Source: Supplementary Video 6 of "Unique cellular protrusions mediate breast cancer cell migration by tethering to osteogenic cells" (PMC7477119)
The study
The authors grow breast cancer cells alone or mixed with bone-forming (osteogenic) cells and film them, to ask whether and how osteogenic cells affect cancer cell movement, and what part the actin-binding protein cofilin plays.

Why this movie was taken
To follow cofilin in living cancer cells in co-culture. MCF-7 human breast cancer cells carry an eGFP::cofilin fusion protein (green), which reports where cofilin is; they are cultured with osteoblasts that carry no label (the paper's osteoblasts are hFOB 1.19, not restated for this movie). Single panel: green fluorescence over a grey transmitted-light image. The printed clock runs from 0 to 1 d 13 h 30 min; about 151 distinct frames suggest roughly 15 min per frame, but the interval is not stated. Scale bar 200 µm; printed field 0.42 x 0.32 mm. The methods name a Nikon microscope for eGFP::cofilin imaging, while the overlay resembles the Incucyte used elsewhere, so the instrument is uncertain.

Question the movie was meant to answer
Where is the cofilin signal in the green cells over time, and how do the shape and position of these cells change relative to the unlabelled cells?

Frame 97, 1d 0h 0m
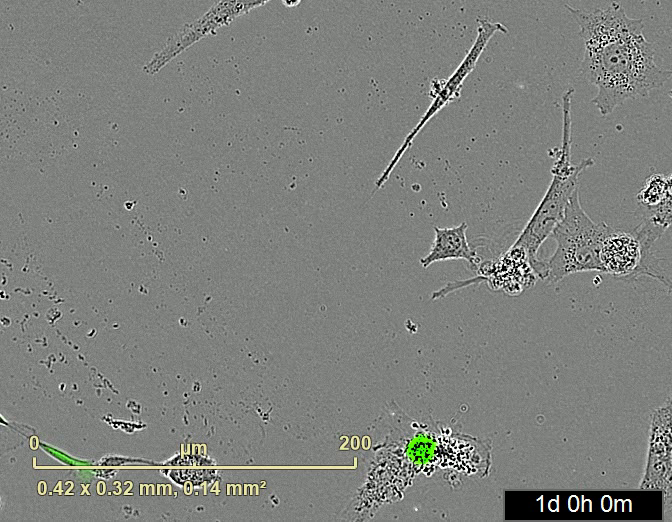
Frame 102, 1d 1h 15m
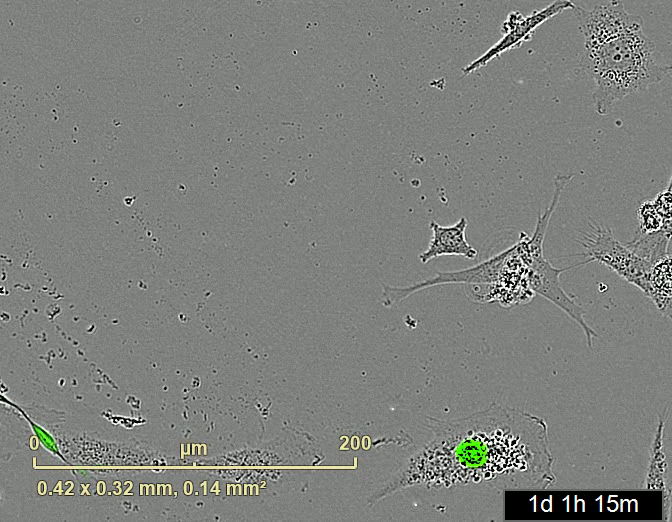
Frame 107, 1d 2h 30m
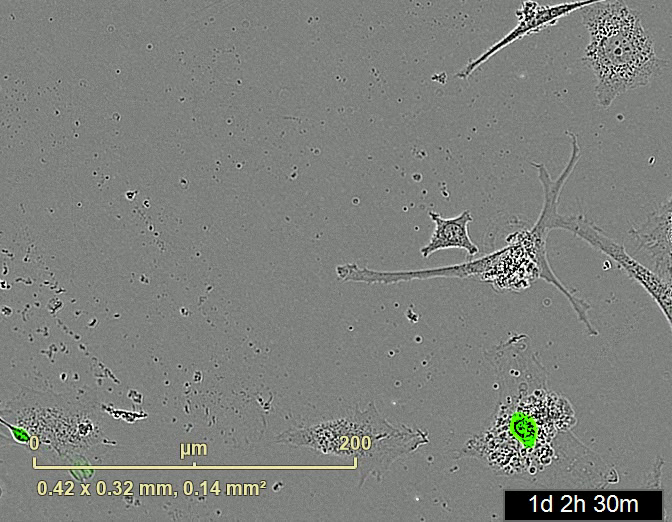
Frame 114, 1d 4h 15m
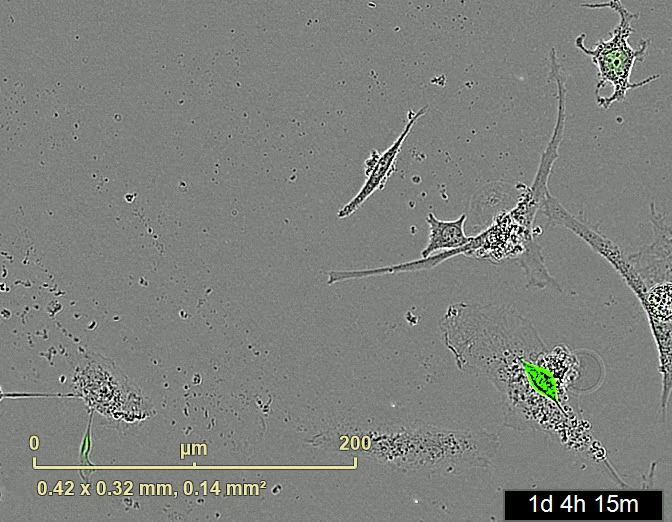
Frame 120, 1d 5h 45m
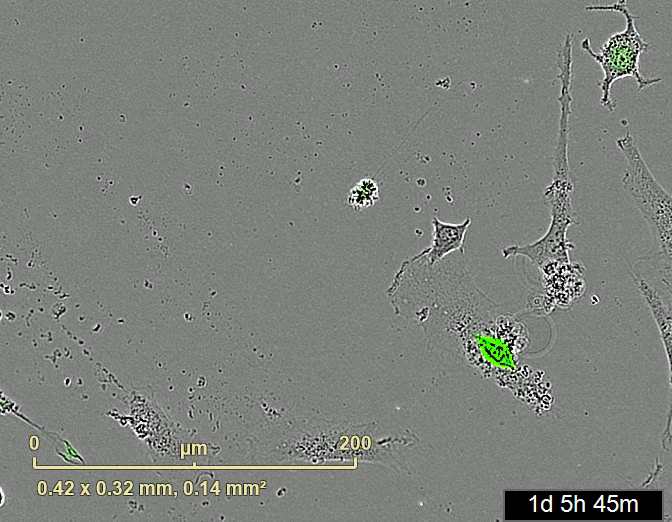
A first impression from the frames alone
An unlabelled cell carries a cofilin-labelled cancer cell for more than 12 h through turns, reversals and stalls. Seen: the labelled cell keeps its place in the unlabelled cell's granular mass. It turns when the sheet turns, moves when the sheet renews its front, and stalls when the carrier is caught between front and tail (frames 144-151), with no labelled lamella of its own. Inference: the displacement belongs to the carrier. Tracking the label alone would score a passively moved cancer cell as motile, and stromal hitchhiking would be a route for dispersal needing little cancer cell motility. Whether the cell lies on top, below or inside is unresolved.

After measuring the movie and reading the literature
Bone-forming cell carries a cancer cell 13 hours
One labelled breast cancer cell moves closely with an unlabelled, probably bone-forming, cell for 13.5 hours, which the paper already reports; the film adds that cell debris beside it makes the same trip, although whether the cancer cell also pulls was not tested.

What cannot be tested here comes first: no film of this kind shows traction, depth, or what a motility-blocked passenger would do, and the one available test of leadership, time lag, was symmetric (0.71 and 0.69 at plus and minus one frame).

The observation itself holds for one ride, 1 of the 2 brightly labelled cells followed. From 24 h to 37.5 h the labelled MCF-7 cell covers about 352 µm of path and 201 µm net, lodged against the granular centre of a broad unlabelled cell. With green masked and stage jitter removed, its steps correlate 0.93 with the surrounding texture, against a null maximum of 0.27. When the same cell slid along its tether towards an almost still osteoblast, the measure gave 0.18. The movie thus contains drawing-in along a tether, then body-on-body carriage.

The match is not perfect. The label's summed displacement exceeds the texture's by 45-51 µm, from matcher bias or real slip, and it slips within the mass in the last frames. A minor crawling contribution stays open. The 'reversals' are a wide U-turn and the 'stall' a slowing to about half speed.

The carrier is not the cell first tethered. That host rounds up, blebs and ends as a refractile, ballooned lump, as dying cells do, while a neighbour spreads in and takes over. The lump then stays about 19 µm (range 11-32) from the label and makes the same journey (hand-placed). If it is dead, as it looks, the carrier can move cargo that does not crawl. It does not prove that the living cell exerts no force.

In Video 5 one rounded green cell rides similarly at about 25 µm/h, while another stays put. Video 4 shows tether pulling, then a rounded cell on an unlabelled one. MCF-7 alone spread little.

The central claim is the paper's own: cancer cells are 'dragged', and this movie's legend says the cell remains attached and migrates with osteoblasts. Cofilin knockdown lowers co-migration but not migration alone. The nearest outside paper opened, PMC6342997, has cancer cells crawling actively on fibroblasts. What remains is a velocity correlation, one hand-over and one co-carried lump: confirmed, mostly rightly interpreted, already in the source.

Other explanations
1. Active crawling on the carrier, as cancer cells do on fibroblasts in PMC6342997. For: the 45-51 µm excess over texture, slip at 148-151, thin processes. Against: most of each step is shared, and the apparently inert lump makes the same journey. As main drive about 10%; as a minor contribution, not excluded.

2. The labelled cell leads and the sheet follows. For: zero lag does not exclude it. Against: no broad labelled front; the sheet spreads ahead by eye. About 5%.

3. Artefact (jitter, mask leakage, spliced frames). Jitter removed without loss, mask widened, contrast epoch negative; only the last frame repeats. Under 2%.

Side questions, independent of the above:
4. The cell is inside the carrier rather than on it: about 10%. Its outline keeps changing from round to spindle (eccentricity 0.33-0.89) and it was tethered from outside before; no z data.
5. The first host divided, with a daughter as carrier: about 10%. Against: the spreading cell is already separate at 87-93, and the blebbing body ends as a ballooned lump.

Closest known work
Nearest: PMC7477119 (source, opened). Same phenomenon and same movie, read as osteogenic cells dragging cancer cells. Left as new: a velocity correlation for one ride, one hand-over between carriers, one co-carried lump.

Nearest outside the source: PMC6342997 (opened). Cancer cells attach to fibroblasts, including the apical surface, and migrate on fibroblast protrusions via integrin α5β1 and fibronectin. There the cancer cell crawls actively, and MCF-7 formed islands.

PMC3296689 (not opened; abstract opening seen): MCF-7 and breast fibroblasts form heterotypic adhesions, cadherin-23; an adhesion route, not transport.

PMC7140612 (not opened; abstract opening seen): N-cadherin mesenchymal cells lead epithelial cancer collectives; leader-follower, not single-cell riding.

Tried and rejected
Texture segmentation of the carrier merged an angular neighbour and a debris rosette (frames 123-147), so its centroid was not used over the whole ride; masked patch matching replaced it, with the summed-step shortfall reported above. Phase-correlation drift gave implausible shifts and fixed debris patches replaced it. Field jitter as the cause of the zero-lag peak was tested and rejected. Lead-lag came out symmetric, against using it to name a leader. The lump was placed by hand, with no position for frames 125-129 and no automated check. Two searches on hitchhiking and dorsal-surface riding returned mostly microbial or unrelated work.

